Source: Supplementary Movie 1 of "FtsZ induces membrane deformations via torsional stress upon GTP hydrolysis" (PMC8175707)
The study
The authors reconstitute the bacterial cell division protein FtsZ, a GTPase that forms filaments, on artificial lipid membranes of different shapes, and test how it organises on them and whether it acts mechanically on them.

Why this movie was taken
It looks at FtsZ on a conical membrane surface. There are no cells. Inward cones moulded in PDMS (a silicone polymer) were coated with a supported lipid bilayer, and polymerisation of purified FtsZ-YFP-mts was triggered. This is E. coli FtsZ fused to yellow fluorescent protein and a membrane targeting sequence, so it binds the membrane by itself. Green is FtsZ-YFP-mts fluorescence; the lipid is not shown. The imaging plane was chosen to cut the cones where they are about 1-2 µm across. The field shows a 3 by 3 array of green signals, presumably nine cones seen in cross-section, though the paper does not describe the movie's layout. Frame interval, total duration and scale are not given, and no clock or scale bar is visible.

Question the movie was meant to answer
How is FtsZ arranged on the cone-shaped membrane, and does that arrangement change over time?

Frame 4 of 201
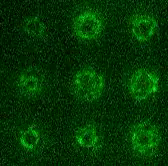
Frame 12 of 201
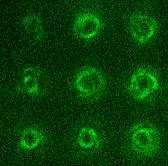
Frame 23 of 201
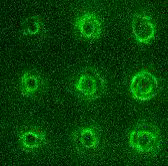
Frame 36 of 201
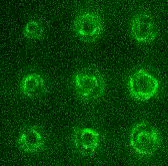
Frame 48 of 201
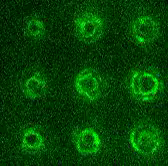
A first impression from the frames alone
Rotation has a preferred sense, with clockwise spells in individual cones. Seen: dense stretches mostly shift counterclockwise, with one lap followed in the top-middle cone (about frames 29-77). The bottom-right cone goes counterclockwise early but clockwise at about 108-136, and the bottom-middle makes a clockwise quarter-turn near 48. Established: this construct rotates with one chirality on flat bilayers. Inference: the bias fits chiral filaments attached in a preferred orientation. Reversals would need bundles of opposite polarity, or assembly sites firing in an order that mimics reversal. The viewing side is unknown, so the sense cannot be compared with flat membranes.

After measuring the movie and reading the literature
FtsZ in nine cones favours one rotation sense
In the one available movie, a bacterial division protein lining nine tiny cones moves both ways round, but in 9 of 9 cones there is slightly more counterclockwise than clockwise motion (as displayed) at its known speed, although the paper says directional preference is absent on cones.

On flat membranes FtsZ-YFP-mts forms rings that consistently turn clockwise (PMC5979038). The source paper put it in conical pits, saw both senses and concluded that directional preference is absent. The first reader thought counterclockwise prevailed, with clockwise spells.

The limits come first. This is one field of nine cones; no other movie shows cones. Nothing here tests the mechanism. Counting distinct streaks finds no bias, 62 counterclockwise against 67 clockwise, and single cones are weak.

Both senses are plainly present. But in 9 of 9 cones counterclockwise power exceeds clockwise between 15 and 90 nm/s (mean index 0.095; z 4.6 against a direction-symmetrised null). The excess peaks at 30-45 nm/s and vanishes below 20 and above 130 nm/s. The published speeds are 34 nm/s flat and 43 nm/s on cones, though my speeds rest on a scale read from Fig. 1. I had chosen the window after looking, so I picked the speed bin on four cones and tested the other five: the excess stayed in every split. Shuffled frames and gaps between cones give about zero, and moved centres or removal of common motion do not abolish it. Two cruder tests give z about 3.

The named episodes fare less well. The top-middle lap is not one track. The bottom-middle quarter-turn is a split, an inner arc going counterclockwise while an outer one goes clockwise. The bottom-right clockwise motion is real but starts in an outer arc while the inner ring goes the other way. Clockwise windows are no commoner than in a stationary biased random pattern (34% against 36%). I read this as bundles of both polarity sharing a wall, not rings reversing.

Patterns also move inward in 9 of 9 cones. Sliding spirals could fake rotation, but tilt times inward speed predicts a small motion of the wrong sign. My two handedness measures disagree, so this is weakened rather than closed.

The paper's example kymograph is at 0.5 um, apparently from the boxed top-left cone, where the index is about zero; it reaches 0.26 further out in that cone. The example is true but does not represent all nine.

The nearest opened paper, PMC5979038, already has the chirality and speed. What is left as new is a weak net sense on cones, shown in nine cones of one movie. That it reflects retained filament chirality is inference. Repeat fields, and flat and conical membrane imaged together and scored blind across radii, would decide it.

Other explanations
1. No preference, as the paper states. For: both senses plain, equal streak counts, weak single cones. Against: 9/9 cones, z 2.8-4.6 in three non-independent tests, speed-specific, holds across cones. About 15-20%.

2. Shared stage or focus motion. For: drift up to about 5 px. Against: m=1 coherence at chance, 9/9 after common-mode subtraction, insensitive to centre, mean ring radius changes by under 1 px with no common direction. About 3%.

3. Spiral arms sliding along the wall (barber pole). For: inward displacement in 9 of 9 cones. Against: measured tilt times radial speed predicts -0.01 to -0.18 deg/frame, the wrong sign and usually far too small against +0.30 to +3.02 measured. Caveat: two handedness measures disagree (7 of 9 positive but within about 1-2 standard errors; tilt negative in 9 of 9), so spiral handedness is unresolved. About 5%.

4. Whole-ring reversals behind 'clockwise spells'. Against: CW windows as frequent as a stationary biased pattern. About 10%.

5. Sites firing in sequence rather than treadmilling: untested, needs single-subunit imaging.

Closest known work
Nearest: PMC5979038 (opened). Same protein on flat bilayers: rings consistently clockwise (N=60, 34 nm/s); moving the membrane anchor to the N-terminus gives counterclockwise. Same: chirality and speed. Differs: flat, one sense only. New here: a weak net sense among mixed directions on nine cones. The senses cannot be compared because the viewing side is unknown.

PMC8175707 (opened, source): same movie; reports both senses, says preference is absent, gives no count.

PMC10709145 (opened): single FtsZ filaments on flat bilayers follow paths heavily biased clockwise. Same: a bias rather than an absolute rule. Differs: flat.

PMC7320174 (opened, keyword passages): speed of FtsZ-YFP-mts variants on flat membranes; the analysis assumes directional rotation. No cones.

PMC6386697 (abstract only): bidirectional FtsZ treadmilling in cells. PMC7756778 (abstract only): FtsZ alignment in elongated vesicles.

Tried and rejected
- Top-middle lap as one track: rejected.
- CW spells as excess reversals: rejected.
- Streak counting: no bias, low-powered, kept as evidence against.
- Shared motion, centring, background: rejected.
- Post-hoc speed window: held on left-out cones.
- Barber pole: predicted speed too small and of wrong sign, but handedness measures disagree.
- A check returned no output; repeated as a check.

